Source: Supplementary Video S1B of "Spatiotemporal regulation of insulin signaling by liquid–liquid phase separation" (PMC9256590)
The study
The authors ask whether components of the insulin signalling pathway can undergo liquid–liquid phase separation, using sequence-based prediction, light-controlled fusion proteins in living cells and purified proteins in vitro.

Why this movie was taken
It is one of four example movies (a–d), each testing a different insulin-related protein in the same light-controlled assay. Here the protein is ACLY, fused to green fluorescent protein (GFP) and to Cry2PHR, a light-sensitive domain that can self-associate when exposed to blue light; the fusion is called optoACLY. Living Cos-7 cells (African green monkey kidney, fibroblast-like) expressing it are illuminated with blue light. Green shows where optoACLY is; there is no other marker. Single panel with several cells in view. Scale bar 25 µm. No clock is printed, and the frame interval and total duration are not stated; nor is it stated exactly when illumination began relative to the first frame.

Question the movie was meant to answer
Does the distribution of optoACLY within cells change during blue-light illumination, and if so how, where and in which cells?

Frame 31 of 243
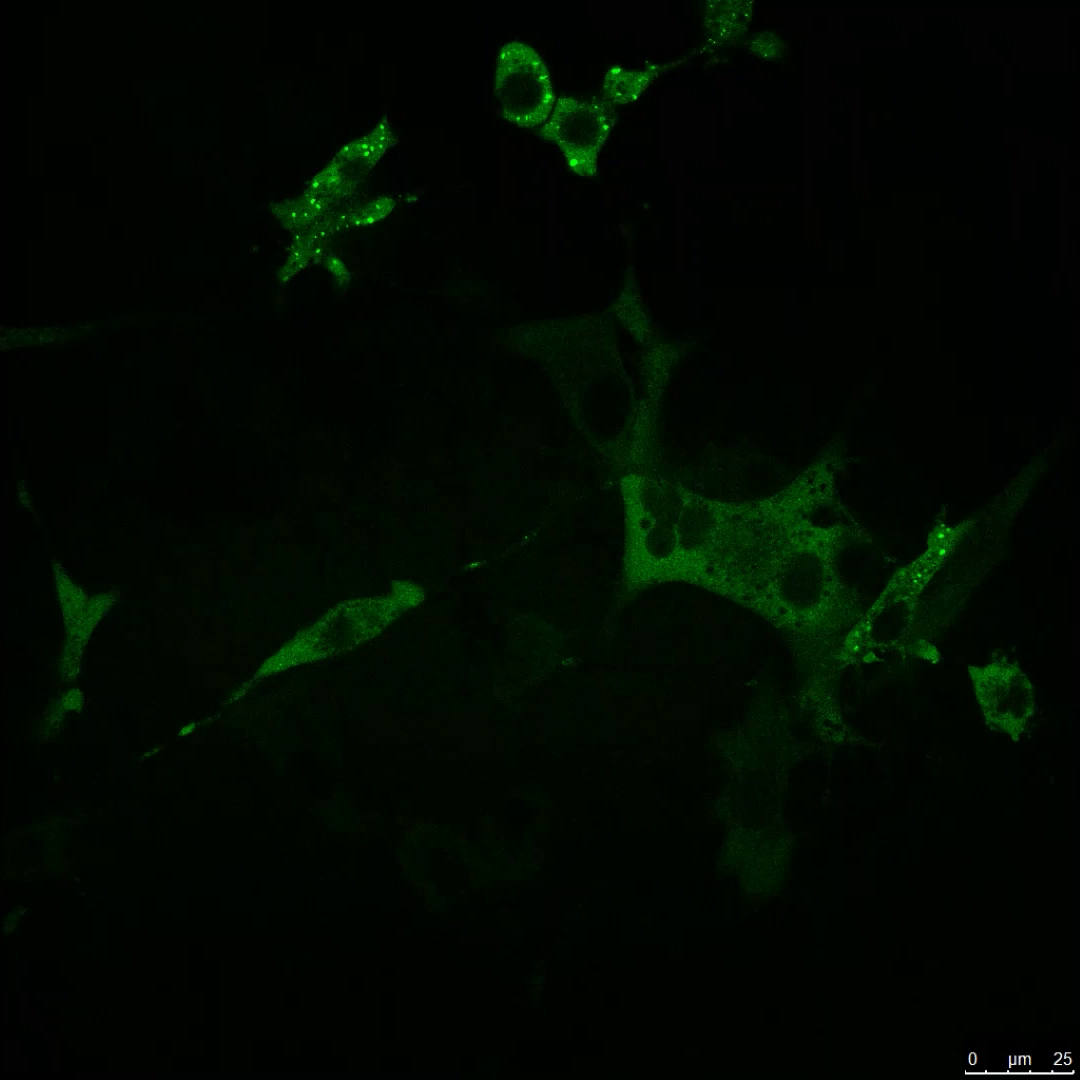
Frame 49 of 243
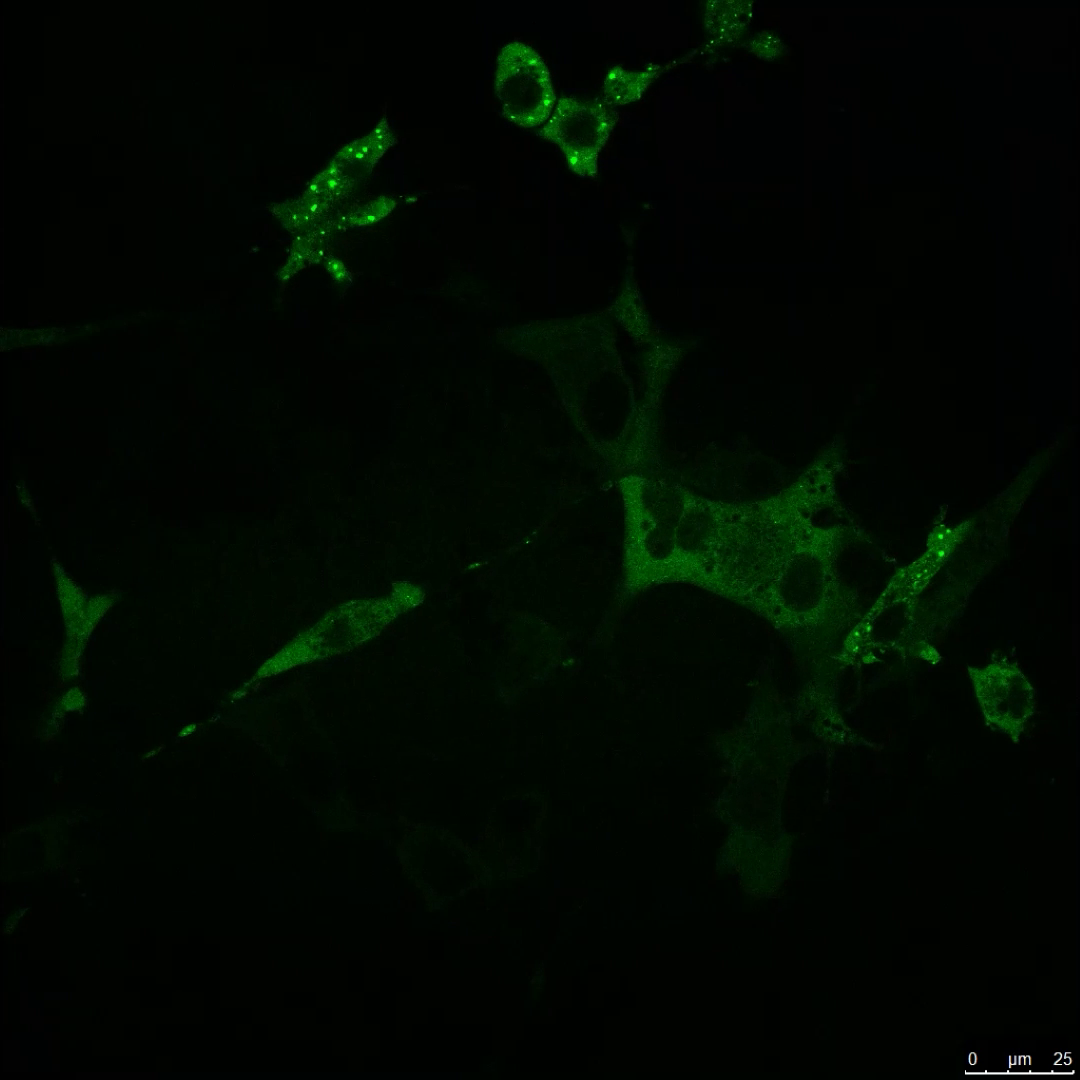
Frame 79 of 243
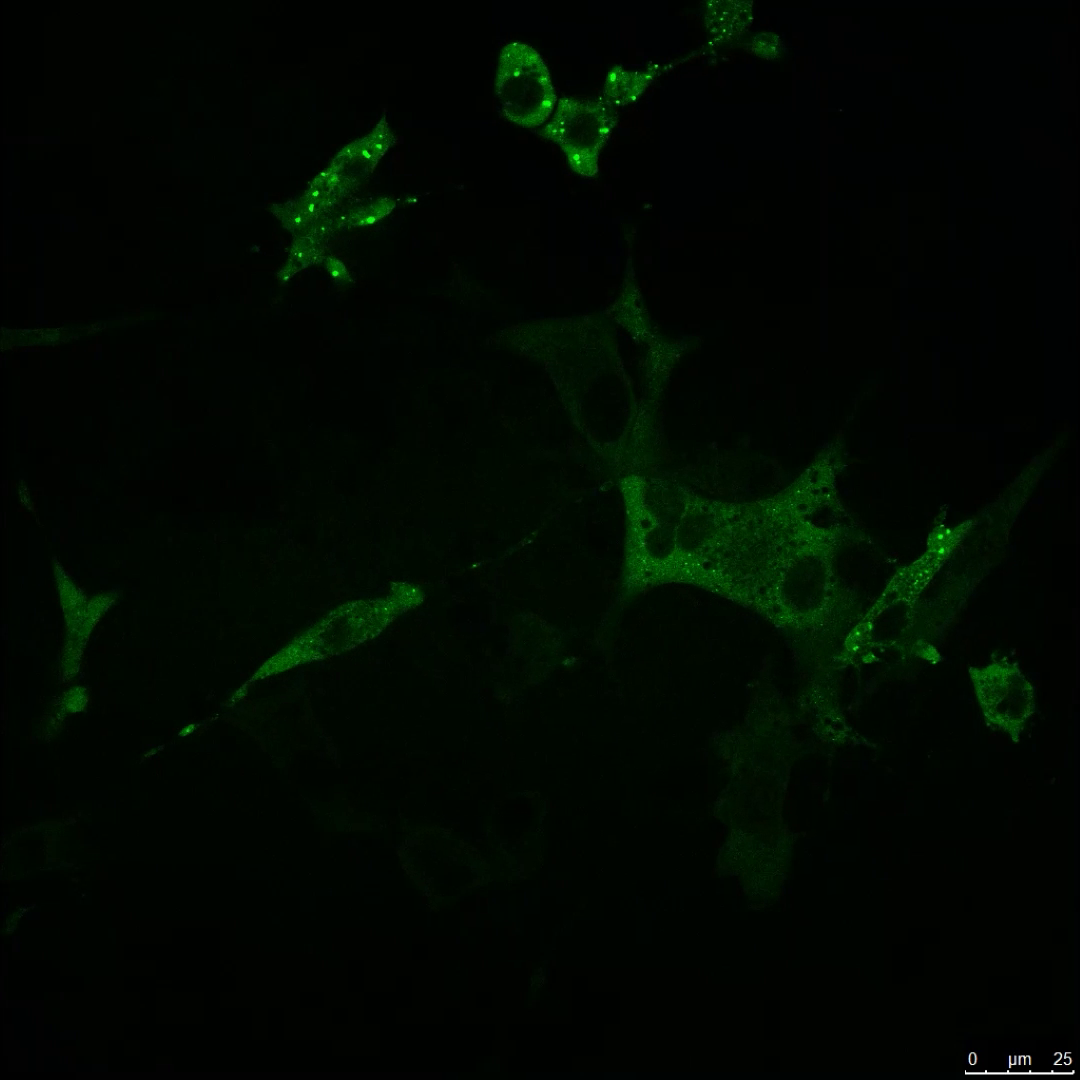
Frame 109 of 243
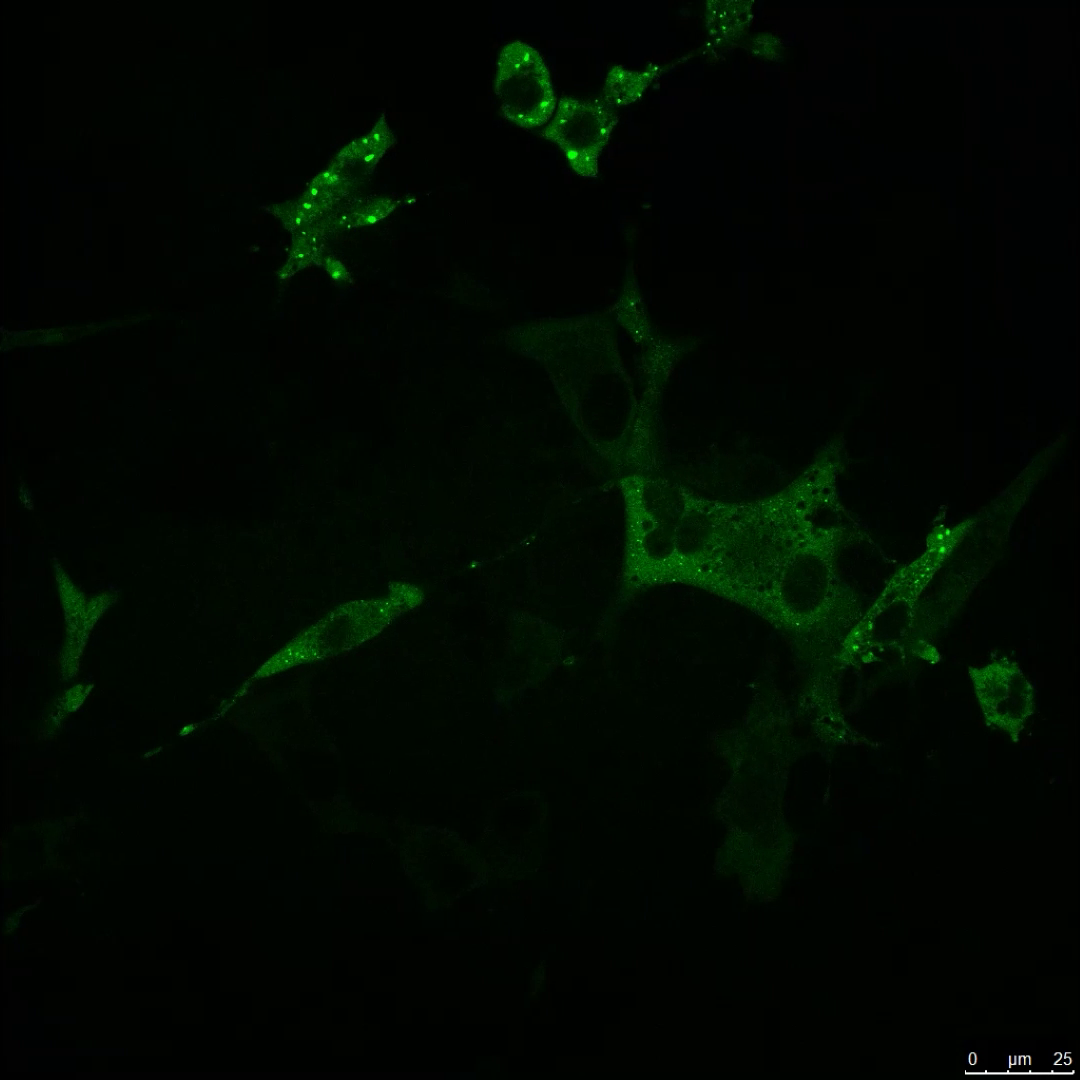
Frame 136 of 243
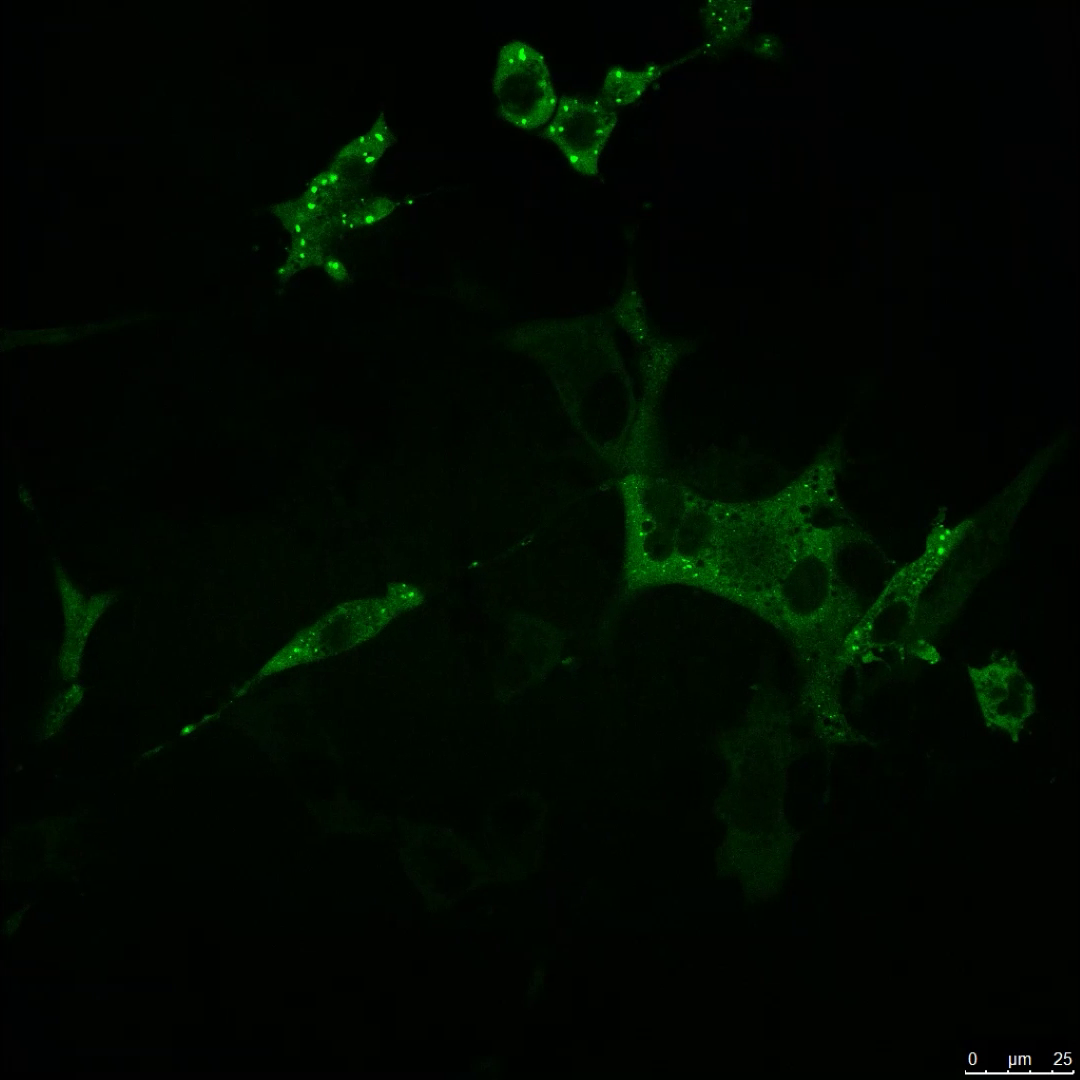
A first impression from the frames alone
Long and cell-specific delay before optoACLY clusters, in an order that does not follow brightness. Frames: the spread and spindle-shaped cells stay diffuse for about the first quarter of the movie, then both become punctate from roughly frame 60. The dimmer branched cell has bold puncta by about frame 109, whereas the apparently brighter forked cell lags until about frame 151. Established: Cry2 photoactivation is normally fast compared with slow imaging series, and its clustering depends on concentration. Inference: if light was on from the start, photoactivation alone is unlikely to set the delay. Slow nucleation near saturation, a cell-state change, competition from endogenous ACLY subunits entering mixed tetramers, or a later light onset could explain it. Mixed tetramers are an interesting candidate because they would change the number of Cry2PHR domains per complex without changing GFP brightness.

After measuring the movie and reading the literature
Light-driven ACLY clusters appear at cell-specific times
Under blue light, a clustering-prone version of the enzyme ACLY forms visible dots at different times in neighbouring cells: across twelve measured areas of one movie brighter cells tend to go first, with about four exceptions.

The tests that would decide the cause cannot be run here: light onset, cell volume, endogenous ACLY and a Cry2-only control movie are all missing. The one reversal on which the first reader's claim leans is also fragile. The dim branched cell precedes the brighter forked cell in 7 of 15 detector settings, including all six strict ones; in the others the forked region crosses threshold at frame 1 on existing texture.

What is seen is that neighbouring cells become boldly punctate at different times. The file holds 81 real time points, with video refreshes that blur onsets. Spot contrast leaves baseline near frames 46-49 in the spindle and spread cells, 61 in the branched and 94 in the forked cell, the last with a wide interval. Triangular and two other dim cells never reach bold contrast. Added artificial spots show that bold early puncta would have been found in the branched, forked and triangular cells, less reliably in spread and spindle, and faint ones mostly missed. Part of the delay may therefore be slow growth below visibility.

Brightness does matter overall: in 12 regions rho is -0.51 to -0.64, with p below 0.05 in 14 of 15 settings. Three bright regions were already punctate at frame 1 and were left out of the reader's comparison. About four regions are out of order, including a modestly bright upper-right cell that clusters by frame 19 and a bright round cell that barely responds. Different parts of the branched cell also differ by roughly 120 frames, so depth or shape can shift apparent onset.

A common late light onset is unlikely because three regions gain contrast during frames 1-43, although a fourth, bright and already punctate, is flat.

Known CRY2 behaviour, with clustering speed depending on concentration (PMC5482817), explains the main trend; the exceptions remain unexplained. In S1A, with another protein, four cells also differ in timing and brighter ones lead, so an ACLY-specific cause is not required. Mixed tetramers are possible but untested.

The source paper says optoACLY clusters and shows one image, apparently this movie's star cell, which was punctate from the first frame. It shows expression-dependent condensation for IRS1-GFP instead. No per-cell optoACLY timing or light schedule was found. This is unreported detail of a known kind, and a caution that the example cell does not show a diffuse-to-punctate change in this movie.

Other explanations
1. Common light onset near frame 60: about 7%. Against: star, twin and upper-right change within frames 1-43, though growth of pre-existing puncta in the dark is not strictly excluded. For: no light onset is stated, and slim is flat early.
2. True nucleation lag near saturation: about 15%. For: contrast-1.0 spots would have been seen early in branched, forked and triangular. Against: faint spots mostly would not, and recovery is only 61% in spread and spindle.
3. Cell state (rounding, movement): about 8%. For: the unresponsive bright cell is small and round; the forked cell moves and dims from 50 to 43. No independent marker.
4. Endogenous ACLY in mixed tetramers: about 3%. For: homotetrameric core (PMC10115795, abstract); fusion-partner oligomeric state affects CRY2 clustering (PMC5482817). Against: untested; timing also differs between cells in S1A without ACLY.
5. Uneven light dose or earlier exposure: about 4%. Onset versus y rho 0.50, p 0.09; versus distance from centre -0.09.
6. Measurement effects (refreshes, edge texture, thickness) producing most of the reversals: about 3% alone, but they probably contribute; the key reversal is setting-dependent.

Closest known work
PMC5482817 (passages opened) is nearest: CRY2 clustering kinetics and efficiency correlate with intracellular concentration and depend on the fused protein's oligomeric state. Same: CRY2PHR fusions, expression dependence. Differs: fluorescent-protein tags, HeLa cells; no out-of-order cells in passages read. Left as new: only per-cell timing for optoACLY and about four exceptions in one movie.
PMC12661439 (passages opened): concentration-dependent AtCRY2 oligomerization in HEK293T. Same: concentration dependence. Differs: small oligomers, not puncta.
PMC9256590 (source, opened): optoACLY clusters in light; IRS1-GFP condensates depend on expression. Per-cell optoACLY timing not reported.
PMC12447120 (passages opened): optogenetic IKK clustering; no per-cell delay found.
PMC10115795 (not opened, abstract): ACLY homotetrameric core; no optogenetics.
The original optoDroplet paper was not found, so its saturation and lag results were not compared.

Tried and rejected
Mixed onset definitions in a check (rho -0.63, p 0.014, delayed cells -0.10) were replaced by one detector swept over 15 settings. Bandpass variance was rejected as a clock: it jumps at refreshes and rises in the triangular and round cells; it also went against my reading, with the forked body passing 0.03 by frame 31, as early as the branched cell. With a low noise-based threshold, branched (73) and forked (79) barely differ for two spots, though they are 88 and 166 for three. Low-threshold spot counts pick up texture from frame 1. The first injection script returned nothing. The rho of -0.95 after dropping the round cell was post hoc and omitted the upper-right cell; not relied on. Strict brightness ordering and complete independence from brightness are both rejected.

